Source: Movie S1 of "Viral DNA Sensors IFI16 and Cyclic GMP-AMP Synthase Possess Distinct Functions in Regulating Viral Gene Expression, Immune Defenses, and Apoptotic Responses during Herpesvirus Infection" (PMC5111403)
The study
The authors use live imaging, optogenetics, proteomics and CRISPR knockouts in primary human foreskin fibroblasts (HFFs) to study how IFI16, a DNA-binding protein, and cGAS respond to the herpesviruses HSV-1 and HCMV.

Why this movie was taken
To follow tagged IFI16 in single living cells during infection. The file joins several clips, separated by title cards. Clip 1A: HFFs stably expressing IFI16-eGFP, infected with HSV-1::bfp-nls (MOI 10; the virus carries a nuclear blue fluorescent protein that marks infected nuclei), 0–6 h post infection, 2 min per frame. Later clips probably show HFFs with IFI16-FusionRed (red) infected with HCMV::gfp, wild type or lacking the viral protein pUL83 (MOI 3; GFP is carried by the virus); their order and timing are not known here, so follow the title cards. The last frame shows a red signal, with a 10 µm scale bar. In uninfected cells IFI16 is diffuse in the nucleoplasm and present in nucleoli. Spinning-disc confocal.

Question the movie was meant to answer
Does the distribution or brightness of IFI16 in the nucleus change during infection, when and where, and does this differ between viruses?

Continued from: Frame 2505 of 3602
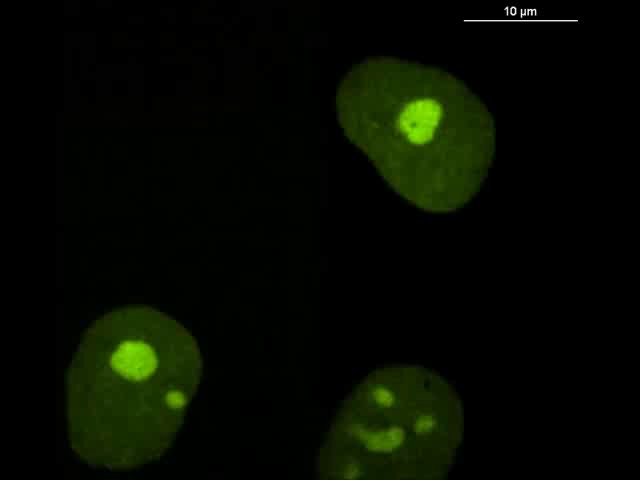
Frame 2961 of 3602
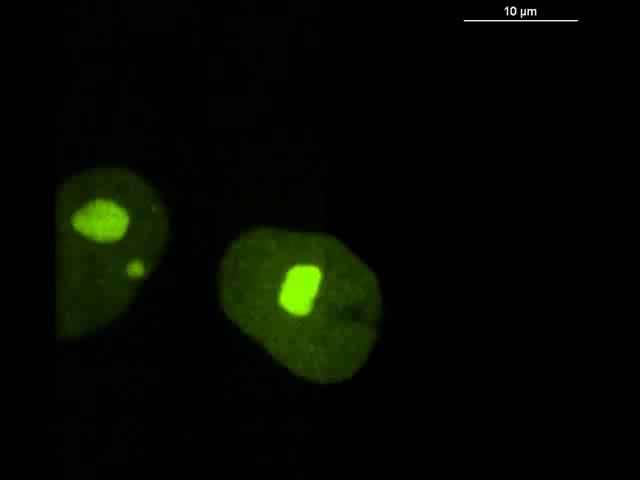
IFI16-eGFP holds its resting arrangement in uninfected fibroblasts, so the control shows neither the rim puncta nor the nucleus-wide loss seen with HSV-1. The best-followed nucleus migrates, stretches and bends, yet IFI16 stays in its nucleoplasm and the same two nucleoli. The smaller one blurs once and recovers, probably through focus. Its persistence and nearly fixed spacing from the larger one support my reading of a nucleolus at the envelope, perhaps tethered through perinucleolar chromatin.

This stability argues against imaging or migration alone driving HSV-1-like loss. The slightly dimmer nucleoplasm at the end is too modest, in a nucleus leaving view, to establish a decline, and one faint rim speck is not an assembly.

The large nucleolus becomes lemon-shaped, as a deformable condensate might under nuclear strain. A nucleus that entered later, possibly the upper cell returning, has one bright nucleolus and then an IFI16-poor patch near its edge, probably an envelope fold. Other cells come and go, so they offer snapshots rather than histories.

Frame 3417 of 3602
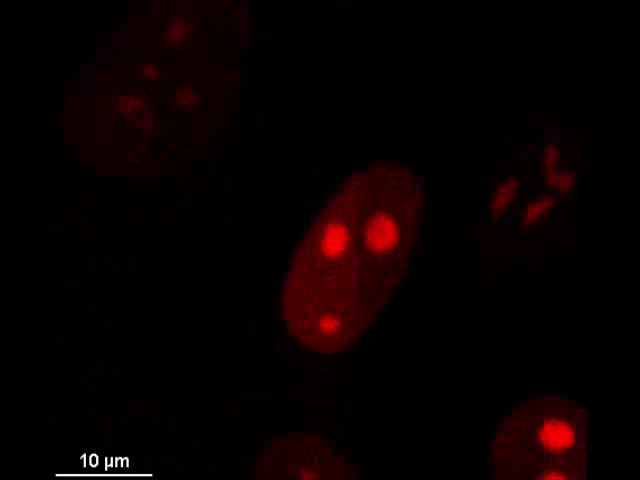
IFI16-FusionRed also keeps its resting arrangement without virus, in a second mock control (0–9 h, 4 min per frame). The best-followed nucleus migrates and turns by tens of degrees, yet IFI16 stays in its nucleoplasm and in the same three nucleoli, with no rim puncta, swelling foci or thinning nucleoplasm. Because the tag matches the HCMV clips, this fills the gap I noted and makes tag-driven aggregation an unlikely cause of the rim assemblies seen without pUL83. It covers only 9 of those clips' 16 hours.

Uninfected nuclei still vary. One dim nucleus holds a horseshoe-shaped IFI16 mass, and another keeps four elongated patches in two views, probably irregular nucleoli. Multiple coarse patches alone are therefore weaker evidence of a viral response than I implied; rim puncta and clumping that develops over time remain stronger evidence.

The eGFP control ended with nucleolar and nucleoplasmic IFI16 intact in its last visible nucleus.

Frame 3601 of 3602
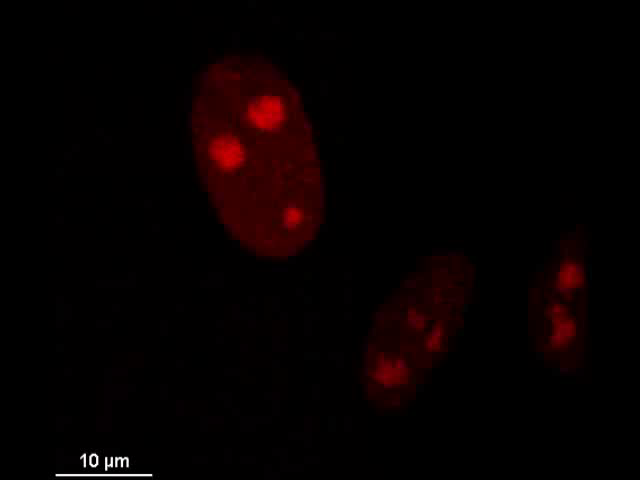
IFI16 keeps its resting arrangement to the end of the uninfected FusionRed control. The best-followed nucleus travels about 14 µm and turns roughly 45°, yet the same three nucleoli stay enriched and turn with it as a set, so the whole nucleus is rotating, probably pulled by the cytoskeleton. It also broadens, and its nucleoli sit slightly farther apart. Nucleoplasmic IFI16 stays within about a tenth of its earlier level and the nucleoli dim only mildly, which flattening, focus or bleaching could explain and which is far from HSV-1-like loss.

A neighbour keeps one elongated IFI16 mass and smaller patches over three views, and another keeps three compact nucleoli. Two late arrivals have ragged patches, so irregular nucleoli do occur without virus, and only clumping that develops over time is telling.

Across the file, IFI16 formed rim puncta and was then lost with HSV-1, stayed diffuse and nucleolar with wild-type HCMV, and built growing assemblies without pUL83 that later shrank as the nuclear signal fell. This fits two viral strategies, removing the sensor or restraining its assembly, but few cells were followed and no viral DNA was labelled.

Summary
IFI16 binds double-stranded DNA and can assemble on it; at rest it fills the nucleoplasm and concentrates in nucleoli. Hours below are estimates that assume each clip plays evenly through its stated span.

With HSV-1 (0–6 h), some nuclei carried small puncta, many at the rim, from the first view (frame 153); these turned over. Around 2.8–3.8 h each followed nucleus formed fresh foci just as its IFI16 drained: first a neighbour with a row of rim puncta (about 400–463), then the tracked cell (456–505), whose nuclear IFI16 halved in about 15 min and was nearly gone within 35 min. Viral BFP-NLS was plain there by 665.

With wild-type HCMV (0–16 h; 881–1537), one fibroblast followed from before visible GFP kept its nucleoplasmic IFI16 near its starting level as GFP rose, without lasting rim puncta. Its nucleoli faded and returned once, and one faded again at the end, probably through focus or tilt.

Without pUL83 (0–16 h; 1993–2353), two nuclei formed one-sided rim puncta within about 1 h. In one, total IFI16 more than doubled, foci swelled to 2–3 µm before GFP appeared at about 10 h, and total IFI16 later fell by more than half.

Mock-infected cells (0–9 h each; 2505–3601) kept the resting pattern.

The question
The movie answers this largely. IFI16 distribution and brightness do change, and the change differs between viruses. HSV-1 gave rim puncta and foci, then loss throughout the nucleus before plain reporter in the tracked cell (153–665). Wild-type HCMV gave neither lasting rim puncta nor clear loss despite GFP expression (1225–1537). The pUL83-lacking virus gave rim puncta, then enlarging foci, then decline (1993, 2353). In the eGFP control no spot rose above half the nucleoplasmic level, whereas HSV-1 foci reached two to three times it; with the FusionRed control, this makes tag aggregation or imaging unlikely causes.

ICP0 is the leading candidate for the HSV-1 loss: other work finds it promotes IFI16 degradation (PMC6650555). In the paper's companion movie, IFI16 persisted with the mutant d109 but drained from a nucleus into small foci with d106; these mutants are usually described as lacking and retaining ICP0. The DNA content of puncta is not shown. Few cells were followed, encoding refreshes distorted reporter onsets, and the FusionRed control covers only 9 h.

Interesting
1. Nucleoli may supply IFI16 to assemblies. Without pUL83, one nucleolus broke up as foci formed while total nuclear IFI16 stayed nearly level (about 2000–2110), which favours redistribution; nucleolar stress could also do this. Confidence is moderate. Photoconvert nucleolar IFI16 and follow it, with a second nucleolar marker.

2. HSV-1 foci appeared as the free pool fell and kept their brightness while it lost about two thirds (456–484), then faded with it (489–505). Assembly may give brief protection, or foci may last until the pool is too low to replenish them. I am confident in the order, not in its mechanism. Combine photobleaching recovery, proteasome inhibition and ICP0-mutant virus with labelled viral DNA.

3. Infected nuclei bent around GFP-filled cytoplasm, and a probable vacuole left only a temporary notch (1417–1529). Cytoskeletal or centrosome–Golgi pressure could reshape them; a viral assembly compartment is less certain. A viral cause is doubtful because uninfected nuclei also bent or notched (by 2961). Compare matched mock cells carrying centrosome, Golgi and lamin markers, with and without myosin or dynein inhibition.

